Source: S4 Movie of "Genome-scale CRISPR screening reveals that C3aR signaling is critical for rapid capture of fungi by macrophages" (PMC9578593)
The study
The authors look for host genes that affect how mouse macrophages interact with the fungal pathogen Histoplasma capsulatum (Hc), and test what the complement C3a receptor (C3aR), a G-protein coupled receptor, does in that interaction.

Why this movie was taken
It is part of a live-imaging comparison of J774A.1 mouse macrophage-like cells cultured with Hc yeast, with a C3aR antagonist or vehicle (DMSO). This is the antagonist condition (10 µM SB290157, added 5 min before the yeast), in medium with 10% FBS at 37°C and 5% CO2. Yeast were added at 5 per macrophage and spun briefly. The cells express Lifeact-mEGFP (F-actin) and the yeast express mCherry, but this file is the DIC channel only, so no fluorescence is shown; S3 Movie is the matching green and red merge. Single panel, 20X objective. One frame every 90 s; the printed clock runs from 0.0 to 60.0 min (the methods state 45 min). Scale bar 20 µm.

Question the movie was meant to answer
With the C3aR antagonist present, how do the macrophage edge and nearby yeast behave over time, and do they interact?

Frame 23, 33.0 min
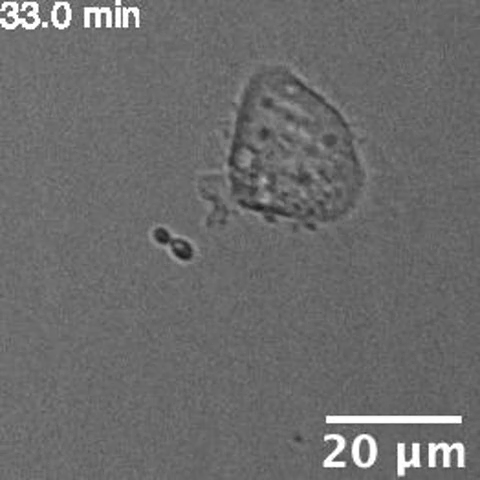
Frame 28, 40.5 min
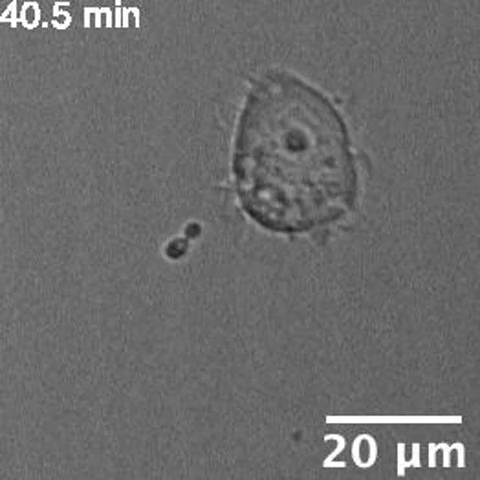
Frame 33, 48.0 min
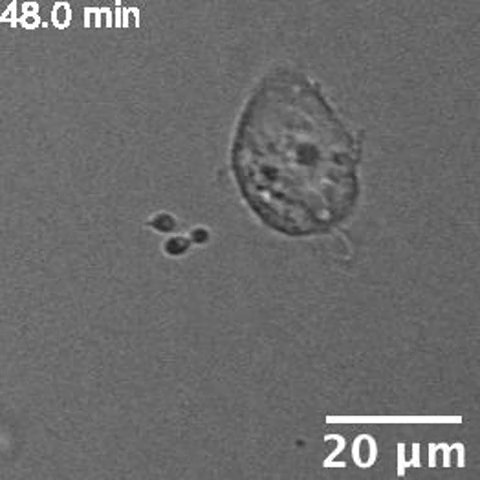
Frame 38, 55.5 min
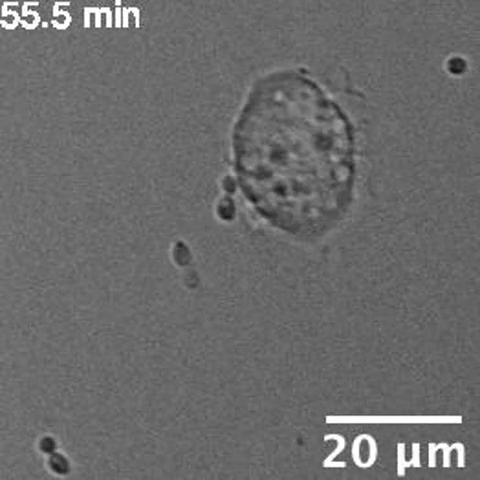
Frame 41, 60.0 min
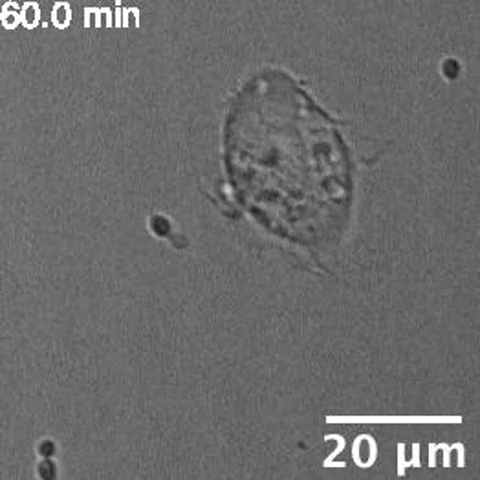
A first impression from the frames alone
The captured pair moves toward the macrophage while the other visible yeast drift the other way. Seen: between 49.5 and 55.5 min the pair's midpoint moves toward the flank at every step, roughly 4 µm in the first step and about 2 µm in each later one. The neighbouring yeast starts only about 5 µm away but moves mainly away from the macrophage's level in the 49.5 to 51.0 min step. From 51.0 to 55.5 min the neighbour and the two other yeast share a drift component opposite to the pair's main direction. A uniform flow should carry adjacent yeast the same way, so this weakens the notes' reading that passive drift largely produced contact. Faint fine lines lie on the flank facing the pair at 49.5 min, just before the move. Inference: a retracting filopodium too thin for this contrast may have reeled the yeast in, so the antagonist may not have abolished active capture. Known: yeast-sized particles can diffuse micrometres in 90 s, so chance remains a real alternative with few steps.

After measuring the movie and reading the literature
Chance drift may have delivered captured yeast pair
In one movie, one yeast pair that had been pivoting in place near a drug-treated macrophage moved about 4 micrometres in one 90-second interval and ended up on the cell, but free yeast take steps just as large in scattered directions and no continuous cell process is seen bridging the gap, so pulling is neither shown nor excluded.

What could not be tested comes first: this is one pair, one cell, one frame per 90 s and no membrane label, so neither a pull nor its absence inside the decisive interval can be seen.

The approach itself is real. Between 49.5 and 55.5 min the pair moved 4.3, 2.2, 2.4 and 1.6 µm and closed on the flank in 4 of 4 steps, with only the first two before contact. The contrast with other yeast is weaker than stated. In the first step the neighbour went downward but ended no farther from the cell. Over 51-55.5 min both other trackable yeasts went net downward while the pair went up, yet step by step the directions scatter from opposite to parallel. That excludes uniform flow as sole cause, but not independent wandering.

Earlier the pair had pivoted about one nearly fixed body, as if stuck to the glass. Against 23 steps of three free yeasts (rms 3.4 µm; 7 of 23 at least as long as 4.3 µm), its step length is ordinary. Its direction is less so: p = 0.05 for one step, 0.03 for two, 0.04 for three, and much the same whichever yeast is dropped. Because the pair was chosen for being captured, a fairer two-step value is about 0.06-0.10. New yeast entering at 48-51 min hint at a disturbance.

The faint flank line at 49.5 min is a genuine actin spike aimed toward the pair. Lifeact beyond it is at background. A DIC path from spike to bud beats background paths, which speaks for a thread; beyond the spike, however, it falls to p = 0.06-0.09 and is no stronger than in frames where the pair did not move. A clear process does meet the bud at 42.0 min. No approach followed, only 4 of 4 unusually quiet rotation steps, a post-hoc hint of tethering that glass adhesion explains equally.

Fig 6B of the paper arrows the 42-min process and the engulfed yeast at 60 min, and the paper reports slower, less directional capture, not its abolition. Cells pulling in particles with thin processes is established, as are J774 filopodia holding bacteria without moving them. S9 and S10 show other assays.

So the approach is confirmed, the opposite drift only partly, and reeling-in is not supported though not excluded. Chance contact after release is favoured at about 70%. Membrane-dye imaging every few seconds in many cells would decide.

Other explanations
1. Reeling-in by a thin process (about 18%; 0 of 2 frames, 34 and 35, show a bridge). FOR: the flank line at 49.5 min is a real Lifeact-positive spike; the bud is visibly met by an actin process at 42.0 min (1 of 41 frames before capture); the p values above; a minimum-cost DIC path from spike to bud at frame 34 exceeds all 200 background paths (1.69 against 95th percentile 1.56). AGAINST: that DIC excess is mostly the spike itself. Started beyond it, p = 0.06-0.09, and the frame-34 gap is no stronger than frames 30-32, where the pair did not move, or than the yeast halo on the far side. Lifeact in the gap is at most 3 grey levels at frame 34 and 8 at 35, against compression ringing of 9-25 on the empty side. The 42-min contact brought no approach in five frames. The same displays recover the 42-min process, but a fainter or membrane-only thread could be missed.
2. The 42-min contact held the pair (about 10%, can coexist). FOR: from 43.5 to 49.5 min 4 of 4 rotation steps are 4 degrees or less, against 1 of 29 before; shuffled p = 0.004. AGAINST: post hoc; sticking to glass fits equally.
3. Uniform flow as sole cause: excluded. 4. Stage drift: excluded. 5. Knock by the neighbour, beside the pair at 48-49.5 min: untestable.

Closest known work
PMC9578593 (opened; source): same cell, same delayed capture; no analysis of yeast motion.
PMC6032007 (opened, passages), nearest for the mechanism: actin-rich extensions of receptor-expressing RBL cells touch beads, retract and pull them to the cell within about 10-30 s. There the bridge and retraction are imaged; here they are not.
PMC3791455 (opened, passages): J774 macrophage filopodia hold surface-bound E. coli, and filopodium contact alone did not displace them. Similar to an anchored target touched without moving; differs in organism and receptor.
PMC6750930 (search abstract only): macrophage filopodia leave membrane particles on the substrate.
Left as new: only the untested possibility of yeast tethering or pulling with C3aR blocked. No paper among the 8 searches reports it.

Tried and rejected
Pair's own earlier steps as the null: rejected, it was anchored. Subtracting a common drift: rejected, the other yeasts do not move together. First debris window missed the spot, replaced. Four-for-four approach as a 1-in-16 test: not used, contact begins by frame 36. A first DIC ridge box near the bud included its halo; replaced by path tests with halo and other-frame controls, which leave a borderline, not an established, line. Faint Lifeact around yeast is compression ringing.

